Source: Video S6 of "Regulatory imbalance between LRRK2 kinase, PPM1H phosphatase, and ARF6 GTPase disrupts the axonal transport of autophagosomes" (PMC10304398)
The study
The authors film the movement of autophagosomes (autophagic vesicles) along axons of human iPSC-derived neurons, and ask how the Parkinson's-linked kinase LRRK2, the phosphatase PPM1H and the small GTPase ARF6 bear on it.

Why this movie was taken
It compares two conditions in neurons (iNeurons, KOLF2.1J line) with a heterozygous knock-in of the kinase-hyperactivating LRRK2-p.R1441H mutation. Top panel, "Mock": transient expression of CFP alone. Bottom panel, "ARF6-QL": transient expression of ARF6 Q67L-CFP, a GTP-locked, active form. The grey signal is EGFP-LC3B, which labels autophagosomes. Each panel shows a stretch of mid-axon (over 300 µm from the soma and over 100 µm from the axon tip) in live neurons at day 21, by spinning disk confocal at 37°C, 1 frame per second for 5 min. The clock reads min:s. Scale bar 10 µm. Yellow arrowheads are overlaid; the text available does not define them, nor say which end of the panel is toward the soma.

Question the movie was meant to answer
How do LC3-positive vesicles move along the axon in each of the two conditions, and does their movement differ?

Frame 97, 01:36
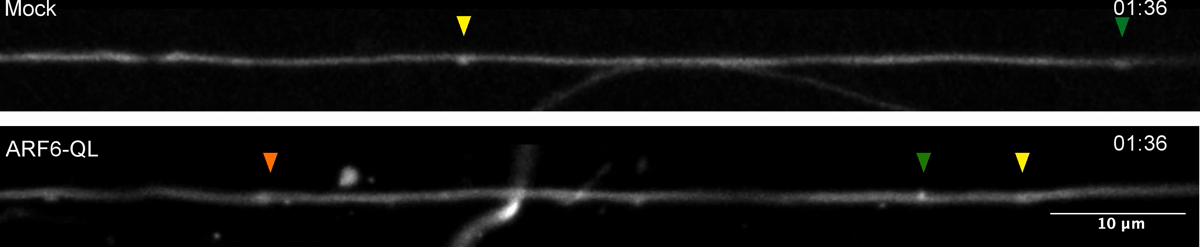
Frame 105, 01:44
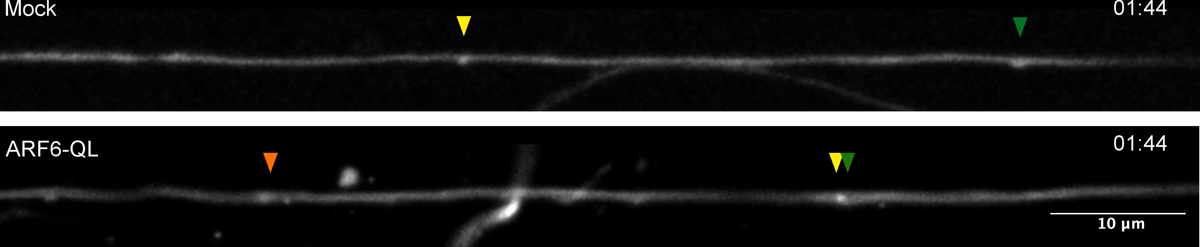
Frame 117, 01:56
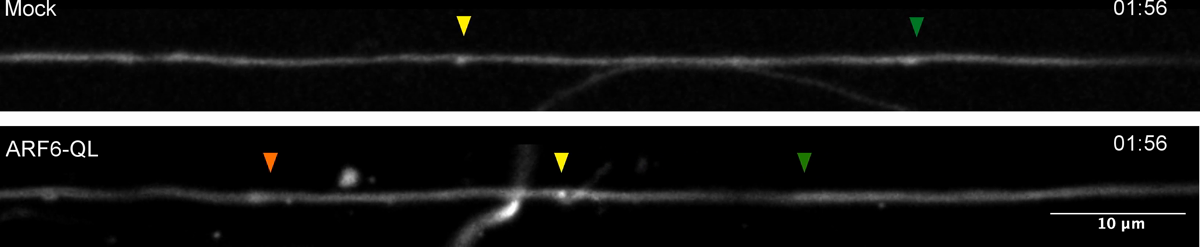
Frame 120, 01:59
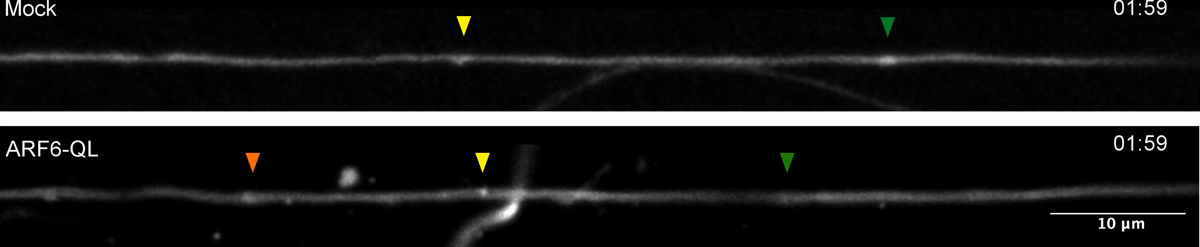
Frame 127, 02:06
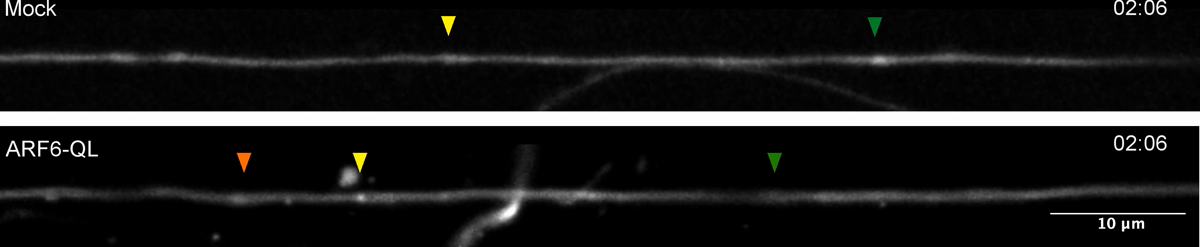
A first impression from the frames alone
Possible exchange of running state on contact, opposite to the overtaking implied by the markers. A dim, broad vesicle moving at about 1.7 µm/s reaches a bright compact one moving at about 0.7 µm/s near 01:42. After contact, a bright compact spot runs at about 1.7 µm/s and a dim broad one nearly halts, while the markers imply passing. Appearance suggests the two kept their order and the run changed hands. Inference: contact may have transferred motors or released a brake. If instead they passed, the vesicles changed brightness and compactness at the same moment, perhaps through focus.

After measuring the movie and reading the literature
Two autophagosomes meet and swap speeds without passing
In one axon (one of 13 encounters looked at) a fast dim autophagosome caught a slower bright one, and the bright one then ran ahead while the dim one nearly stopped, so they probably kept their order rather than overtaking as the authors' traces show; whether contact caused the swap is untested.

This rests on one encounter, 1 of 13 scored by eye in the LC3 movies, and the tests that would settle it (an identity label, z-sections, faster frames) cannot be run on this file.

Autophagosomes here travel leftward, which Figure 5A labels retrograde. Near 01:42 a fast vesicle catches a slower one. The arrows, and the hand-drawn traces in Figure 5A, say the fast one overtook. The pixels favour another reading.

Before contact the leader is compact and bright (amplitude 77±8, width 3.8 px) at about 0.75 µm/s; the follower is dim and broad (39±7, 9.2 px) at 1.5-2.1 µm/s. Afterwards the leader is still compact and bright (93, 3.5 px) but runs at 1.64 µm/s, while the follower is still dim and broad (27±2, 10.7 px) and creeps at about 0.2 µm/s. A model with the compact vesicle in front fits better in 10 of 10 resolved frames, but in the three contact frames order is undecided. The strip shows a faint tail behind the compact spot.

Focus at one position is unlikely to explain this: at the same stretch of axon the compact spot measures 86-90 and the broad one 26. Blur would act the other way. In two measured passes elsewhere appearance broadly stays with the mover, one of them noisy. Against the reading, the leader brightens about 20%, the follower dims about 30%, the leader shifts sideways towards the fast vesicle's side, and integrated signals are too noisy to exclude transfer. I put order kept at about 85%.

Seen: a swap of speeds between front and rear positions. Inferred: that the same vesicles kept those positions. Untested: that contact caused it. Opposite changes within about three seconds and a brief joint run favour contact. But the bright vesicle had already varied between 0.05 and 1.5 µm/s before the meeting, it had paused beside a static spot, and the follower stalls where axon brightness falls. Across 13 encounters only three coincide with a run starting, six are passes that did not set the slow vesicle running, and no other movie shows a clear exchange (0 of 4). Coincidence or local track conditions are therefore the likelier cause.

The paper plots the event as a crossing and does not discuss it in the passages read. The nearest work opened describes collisions and tandem runs of cargos in cells; a same-direction exchange in an axon is what remains, and two relevant papers were not open.

The solid gain is a probable identity error in one published trace and a caution about kymograph crossings.

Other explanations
1. Coincident or local-track change of speed, order kept: about 55%, favoured as cause. Evidence as in (b). Against: two opposite changes within about 3 s. I did not compute a formal chance rate.

2. True overtaking, as the arrows and Figure 5A show, with appearance changing: about 10%. For: no speed change is needed, order is unresolved for 3 s, and the leader's vertical offset shifts towards the fast vesicle's side. Against: needs two opposite changes of about 2-fold or more in brightness and width within about 3 s that persist; the same-place check argues against axial focus.

3. Brief fusion then fission, the bright core leaving on the fast carrier: about 5%. For: inseparable for 3 s. Against: nothing decisive; integrated signals are roughly unchanged but noisy, one channel only.

4. Artefact (drift, saturation, repeated frames, blur): under 3%, included in rival 2's share. Against; blur has the wrong sign.

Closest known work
Nearest opened: PMC10645962 (passages read). Label-free cargo tracking shows jams, a head-on collision that reverses a cargo, tandem runs and collective migration. Same: meeting another cargo changes motion. Left as new: a same-direction catch-up in an axon where two LC3 vesicles appear to swap speed and keep order.

PMC6823667 (review, passages read): stationary cargo impedes moving cargo; cites Che et al. 2016, whose title says cargos slow when crossing stationary organelles. Differs: slowing, not release of the caught vesicle.

PMC5235353 (passages read): autophagosomes gain retrograde motility by fusing with dynein-Snapin-loaded late endosomes. Differs: fusion, different partner.

PMC12312394 (review, passages read): LRRK2/JIP4/ARF6 tug-of-war on single autophagosomes; no encounters in those passages.

Tried but not in the open collection: PMC4695265 (Che et al.) and PMC9634976 (Cason et al., autophagosome-lysosome dynamics). Either could hold a closer case.

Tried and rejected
- Peak listing on the whole-movie median: axon texture hid the dim vesicle; replaced by fits at the arrows.
- Vertical offset as an identity tag: mixed, not decisive (leader shifts towards the fast side; follower stays low).
- A general rule that contact releases stalled vesicles: came out against. Only 3 of 13 encounters fit; 6 are passes that did not set the slow vesicle running, in 2 the newcomer stops, and orange begins to move about 20 s before yellow arrives. The unmarked blob near x≈600 likewise shifts before the bright vesicle reaches it. The frame-233 case is weak, because magenta is lost beside the bright process.
- LC3 transfer: unresolved; integrated signals too noisy.
- Motion blur: wrong sign.

